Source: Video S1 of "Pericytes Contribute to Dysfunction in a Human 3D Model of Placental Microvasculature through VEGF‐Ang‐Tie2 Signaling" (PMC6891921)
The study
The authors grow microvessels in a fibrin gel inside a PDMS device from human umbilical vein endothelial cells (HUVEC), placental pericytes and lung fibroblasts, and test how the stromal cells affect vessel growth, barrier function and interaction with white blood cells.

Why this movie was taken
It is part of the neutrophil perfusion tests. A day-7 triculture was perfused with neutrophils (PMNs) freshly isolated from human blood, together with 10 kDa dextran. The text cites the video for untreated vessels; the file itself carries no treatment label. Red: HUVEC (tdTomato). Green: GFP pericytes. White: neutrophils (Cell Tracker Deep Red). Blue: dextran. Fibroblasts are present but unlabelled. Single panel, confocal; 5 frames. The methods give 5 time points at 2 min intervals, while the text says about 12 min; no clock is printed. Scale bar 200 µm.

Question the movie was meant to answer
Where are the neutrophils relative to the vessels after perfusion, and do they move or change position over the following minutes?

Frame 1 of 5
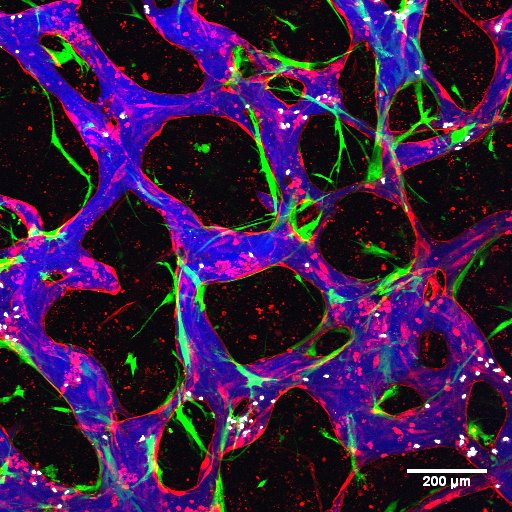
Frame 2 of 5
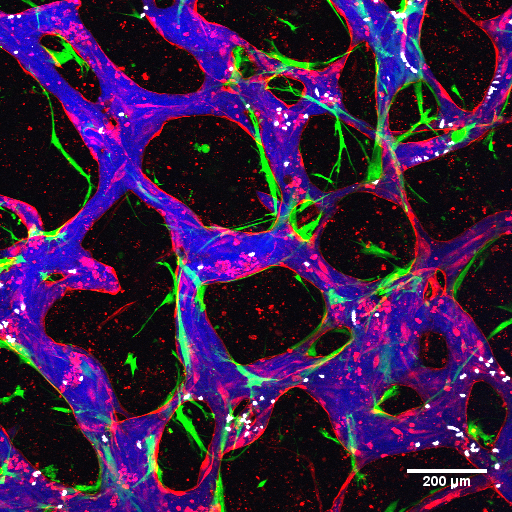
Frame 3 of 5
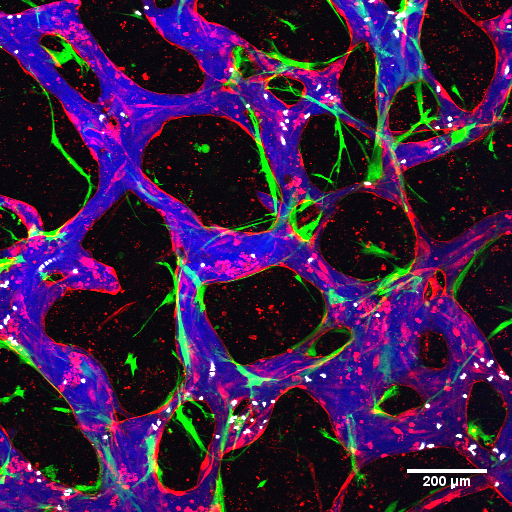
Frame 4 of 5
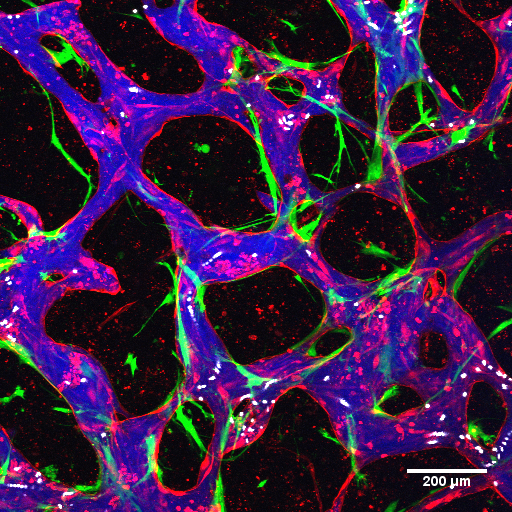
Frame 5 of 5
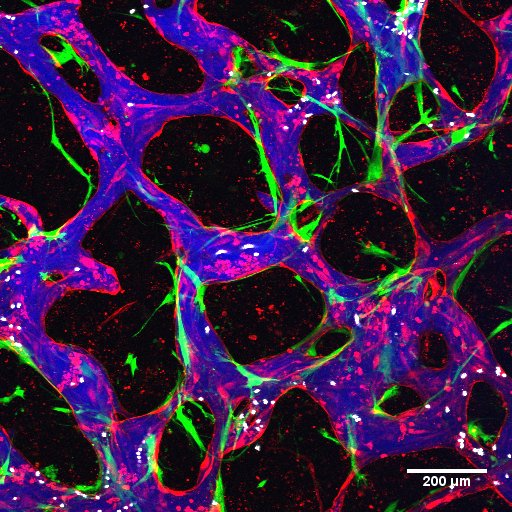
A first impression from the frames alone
One neutrophil moves from inside the vessel outline to the gel side along a pericyte. Frames: one compact neutrophil moves stepwise from inside the HUVEC border to about 27 µm outside it, net about 38 µm. It passes a pericyte tip and body and slows from about 8 to 3 µm/min. Local dextran shows no sudden plume. Established: in inflamed mouse venules, neutrophils travel along pericyte processes before leaving the wall. Inference: this may be spontaneous exit, guided by a pericyte, in a vessel the text calls untreated, where little exit is expected. The slowing would fit a change from lumen to fibrin. A path above or below the tube is not excluded.

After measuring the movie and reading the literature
White blood cell leaves vessel beside a pericyte
One neutrophil in this lab-grown vessel network moves from inside the projected vessel outline to about 27 µm outside it, passing close to a pericyte; the authors' own Figure 7a points an arrow at this very cell and calls it extravasated, and whether the pericyte guided it cannot be tested here.

Two tests that the claim needs cannot be run here: a depth section through the cell, to prove lumen-to-gel crossing, and exit counts with and without pericytes, to test guidance. There is one movie, apparently projected from 5 µm slices.

What is seen concerns one cell. In frame 1 two neutrophils touch just inside the left border of the second vessel at the top edge, as one object of double area; they are separate from frame 2. One stays. The other crosses the outline and ends 27.5 µm outside, net 37.5 µm. Its start is 7-12 µm inside and its end 27-33 µm outside for every outline threshold tried, with neutrophils removed from the outline. Drift is at most 0.1 px. Beside it the gel shows no dextran plume. At thresholds 30-55 it is the only blob more than 10 µm outside in frames 3-4, and one of 2 of 105 in frame 5; at 75, dim vessels drop out and other blobs count as outside.

I put a true crossing during the movie at about 75%. The main rival is a cell already on the outer surface above or below the tube.

Guidance by the pericyte is untested. The cell reaches the pericyte tip by frame 2 and overlies its body in frame 3, but ends about 10 µm from the remaining ridge. About 42% of vessel edge lies within 10 µm of pericyte signal and 56% within 20 µm; the crossing point is about 16 µm away. One case near a pericyte is therefore what chance often gives. The pericyte's upper process fades meanwhile, more than any of the other dim tiles, though several come close.

The slowing, 8 to 3 µm/min, is not seen in any of 28 other tracked cells, so it is not a timing artefact of the field. Its cause is unknown: four steps, no depth, and speeds inside the paper's spread.

'Unexpected in untreated vessels' does not hold. The authors call these tricultures leaky and inflamed, expected extravasation, and report it without stimulation at low numbers. Figure 7a shows this field and its upper arrow marks this very cell as extravasated. Crawling along pericyte processes is known, with depth-resolved counts, in inflamed mouse venules (PMC9672103). What is left as new is one cell's track past a pericyte in a human gel model, without evidence of cause.

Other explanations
1) Already on the outer surface or in the gel above/below the tube in frame 1, then crawling away: about 20%. For: projection only, cell near the border. Against: no blob clearly outside in frame 1 at thresholds 30-55. Needs a z-section.
2) Identity switch with the neighbour: under 5%. Two objects seen in frames 2-5, neighbour static. Only the frame 1 to 2 link rests on a merged object.
3) Drift or stage artefact: excluded by drift of at most 0.1 px.
4) Pericyte-guided exit (a cause layered on the main reading, not exclusive of it): about 10-15%. For: reaches the pericyte tip by frame 2, overlies its body in frame 3. Against: n=1, chance proximity about one half, ends about 10 µm off the ridge.
5) Slowing marks the lumen-to-gel change (also layered): cannot tell. For: 0 of 28 other tracked cells slow at every step. Against: one cell, four steps, largest step already includes the crossing, speeds within Fig. 7c's spread, and movement in depth is invisible.

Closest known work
PMC6891921 (source; opened): same cell marked as extravasated. Left over: its step-by-step track, speed fall and position relative to a pericyte.
PMC9672103 (opened, passages): nearest for the pericyte route. Abluminal neutrophil motility along pericyte processes in TNF-inflamed mouse venules, depth-resolved and counted. Differs: in vivo, stimulated, within the vessel wall.
PMC3448630 (opened, passages): contact with activated neutrophils relaxes mouse pericytes and opens gaps; pericytes given DMSO-treated neutrophils did not change shape.
PMC3608600 (opened, passages): human neutrophils at 4.6 and 4.8 µm/min on IL-1β-activated endothelial and pericyte layers, within this cell's range of 3-8.
PMC6303217, PMC6530229: search results only, not opened.

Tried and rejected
Drift (none). Identity switch (unlikely). Dextran plume (none). My first outline included stationary neutrophils as vessel, so it could have hidden cells sitting outside; rebuilt without them, the result holds at thresholds 30-55 but not for other cells at 75. Slowing as a field-wide effect: rejected, 0 of 28 other tracks, which goes against my first dismissal of the slowing as ordinary. Pericyte proximity beyond chance: not shown (42% of edge within 10 µm, 56% within 20 µm). Pericyte fading as a neutrophil effect: not separable from other fading processes. Second outside cell as a replicate: no path; linking it to (250,429) in frame 4 would need about 48 µm in one interval.

